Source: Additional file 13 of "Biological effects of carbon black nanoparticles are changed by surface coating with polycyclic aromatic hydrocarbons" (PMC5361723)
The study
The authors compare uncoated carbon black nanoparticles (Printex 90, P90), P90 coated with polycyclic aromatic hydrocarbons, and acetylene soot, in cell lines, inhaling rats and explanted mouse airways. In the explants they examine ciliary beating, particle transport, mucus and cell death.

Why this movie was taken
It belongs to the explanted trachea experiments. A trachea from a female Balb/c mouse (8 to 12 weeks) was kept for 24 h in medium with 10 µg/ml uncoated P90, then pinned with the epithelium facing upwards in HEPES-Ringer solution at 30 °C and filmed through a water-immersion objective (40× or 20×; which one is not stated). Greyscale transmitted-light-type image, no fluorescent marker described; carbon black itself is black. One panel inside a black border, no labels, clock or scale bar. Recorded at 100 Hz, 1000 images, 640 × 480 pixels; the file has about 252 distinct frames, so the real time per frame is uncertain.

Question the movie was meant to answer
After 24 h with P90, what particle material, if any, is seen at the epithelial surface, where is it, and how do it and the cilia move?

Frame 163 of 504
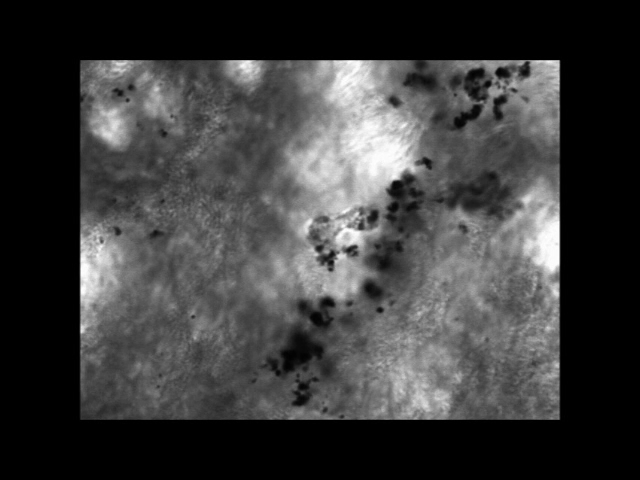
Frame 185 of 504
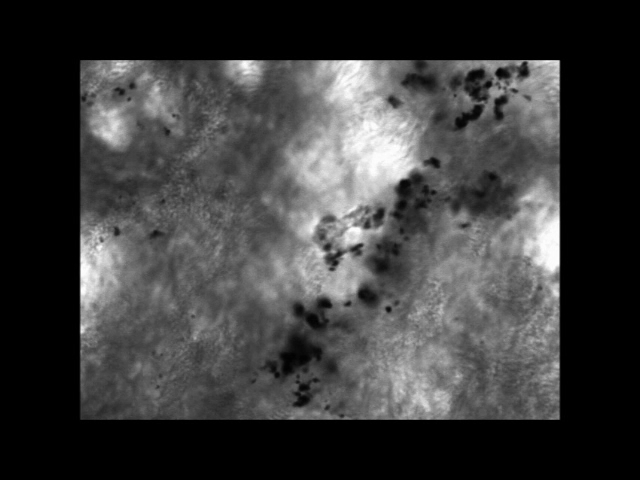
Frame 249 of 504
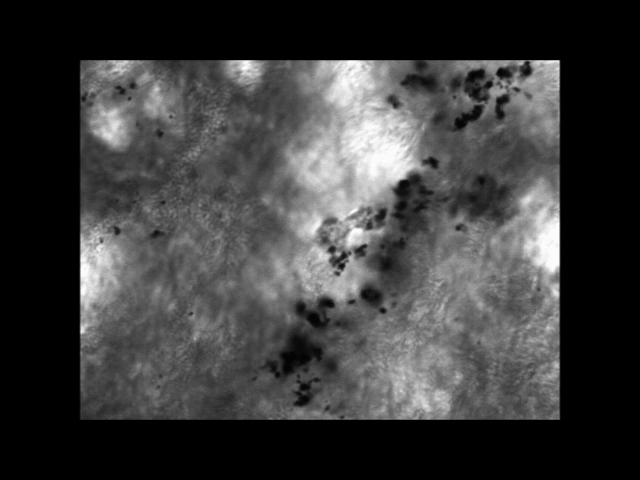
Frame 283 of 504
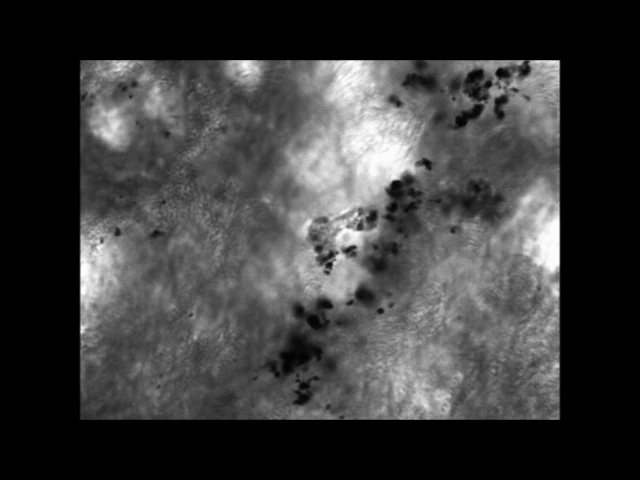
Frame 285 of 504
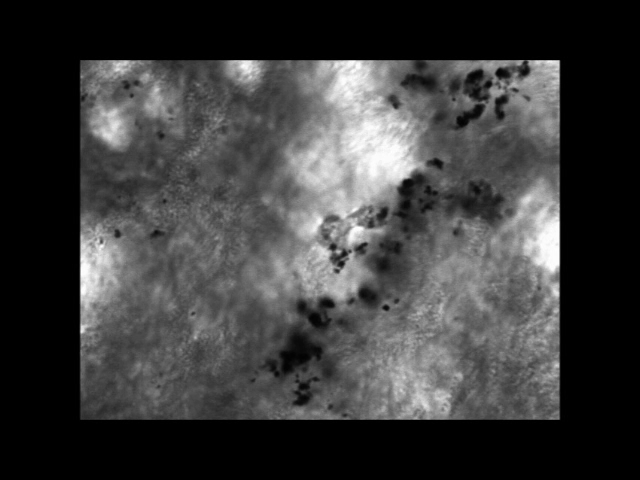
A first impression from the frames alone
A particle detaches from a carbon patch, is caught nearby and then tips at the rhythm of adjacent cilia. Seen: the particle lies against the patch edge at 130–144. By 158–173 it is separate, sharper and nearer the band. It then stays near one place, alternating between upright, oblique and horizontal (173, 185, 187, 249, 302). It shares an apparent rhythm with the comb-like streaks beside it and not with the band. Inference: it moved from a hold in the agglomerate to a hold near or on ciliary tips, so release did not lead to clearance. This may be the clearest case here of individual ciliary strokes acting on a single piece of carbon.

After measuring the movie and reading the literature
Carbon speck slips, then rocks with nearby cilia
In one movie, one carbon speck of about 2 µm beside a larger carbon patch slides about 4 µm and stays there, rocking partly in time with neighbouring streaks that look like beating cilia and partly with the patch.

First, what could not be tested: no label, focal series or mucus stain exists for this field, and the rhythms lie close to the sampling limit. Contact with cilia and direction of drive are therefore inferred. The evidence is one particle, one slip, one movie.

Beside a blurred carbon patch in a P90-exposed mouse trachea there is a dark fragment about 2 µm across, next to a comb of fine parallel streaks. I tracked it through 504 frames, none duplicated.

The first reader thought it detached from the patch at about frames 144-158. It is already separate in the first eight frames, with a brighter gap between. What happens is a slip: slow creep to frame 140, a faster shift around 147-177, then a stay nearby to the end. Net shift is about 20 px (roughly 4 µm), while tissue moves less than 1 px. It also sharpens, perhaps from a change in height.

The tipping is real. The fragment lies flat before the slip, then swings through about 0-120° until frame 300. In frames 301-400 the few usable angles fall in every bin, so rotation is not excluded there; later they stay at 90-150°.

The link to the streaks is real but not exclusive. After frame 170, non-overlapping streak pixels predict vertical position (R² 0.60), horizontal position (0.36) and one tilt component (0.35), though not the other (-0.08). The upper band predicts almost nothing. But the patch predicts vertical motion (0.40), and in the last third the patch (0.33) and lower band (0.40) predict horizontal motion about as well as the streaks (0.39). A control box touching the particle's path did so too. Before the slip, vertical motion already followed the streaks (0.52) and horizontal motion the patch (0.34). Horizontal patch drive thus fades for a time and returns, which is no clean handover.

Best reading, about 65%: a fragment coupled to cilia, possibly through mucus, slips to a nearby hold and is not cleared in the filmed time. Trapping by flow is less likely but open.

The paper states that P90 agglomerates bind mucus or cilia, shows this field in Fig. 2b and maps its beat frequency in Additional file 12B. I found no mention of this fragment, but Additional files 15 and 18 were not opened. In the second movie 3 of 7 agglomerates shared the rhythm of their surroundings, 2 did not and 2 tracks failed. Beads on isolated tracheal cilia report each stroke, and charcoal on piglet trachea is gathered by mucus threads. This is a small, single case of a known kind.

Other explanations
(1) Release from the patch then capture by cilia (first reader): about 10% as stated. For: moves away and sharpens. Against: visible gap from frame 1; streak rhythm already in y (0.52).
(2) Mucus tether to the patch: about 40% as a contributor, not exclusive of the best explanation. For: the patch creeps the same way, its rhythm stays in y and returns in x. Against: nothing seen linking them. Untested.
(3) Held by flow (eddy) without contact: about 15%. Against: no net escape in about 330 frames; orientation partly locked (cos2a). For: angles in all bins in 301-400, sin2a not locked, wide patch-plus-streak correlation.
(4) Streaks are an optical effect of the particle: <5%. They exist while it is elsewhere.
(5) Stage drift or duplicated frames: <3%. The rise in sharpness may be a height change.
(6) Tracker contamination by streak texture or patch blur: likely adds to R² values; slip and tilt are visible in raw frames.

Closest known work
Nearest: PMC5361723 (source, opened): same field, agglomerates said to be attached to cilia, ciliary frequency mapped. Left as new: 1 fragment followed over time, with its slip, tilt and mixed rhythm. PMC6197291 (opened, passages): 0.2 µm beads on tips of isolated tracheal cilia followed through each beat in 3D. Same: an attached particle reports the stroke. Differs: single demembranated cilium, no relocation, no carbon. PMC8620232 (opened, passages): charcoal on piglet trachea collected by mucus threads and carried. Same: carbon at a ciliated surface. Differs: transport, not retention; low magnification. PMC5510807 (abstract only): free beads as flow tracers over nasal cilia.

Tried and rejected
Duplicate or blended frames: none. Failed scripts rerun. Maximum Welch coherence: early epoch not above shifted nulls, exact-Nyquist peaks mislead; in frames 181-504 patch (0.76) equals streaks (0.77), and lower band (0.59) and band (0.39 against null max 0.39) are weaker; replaced by blocked cross-validated regression. Lag: ambiguous near Nyquist. Automatic blob displacement: linkage errors. Frame-rate calibration: inconclusive. A blank-side control box (436-450, 236-252) predicted late motion as well as the streaks did (x 0.40 in 171-504; x 0.59, y 0.53 in 338-504); its edge touches the particle's path, so it is not clean, but it counts against streak specificity. The box below the particle was clean (x 0.02, y 0.00).

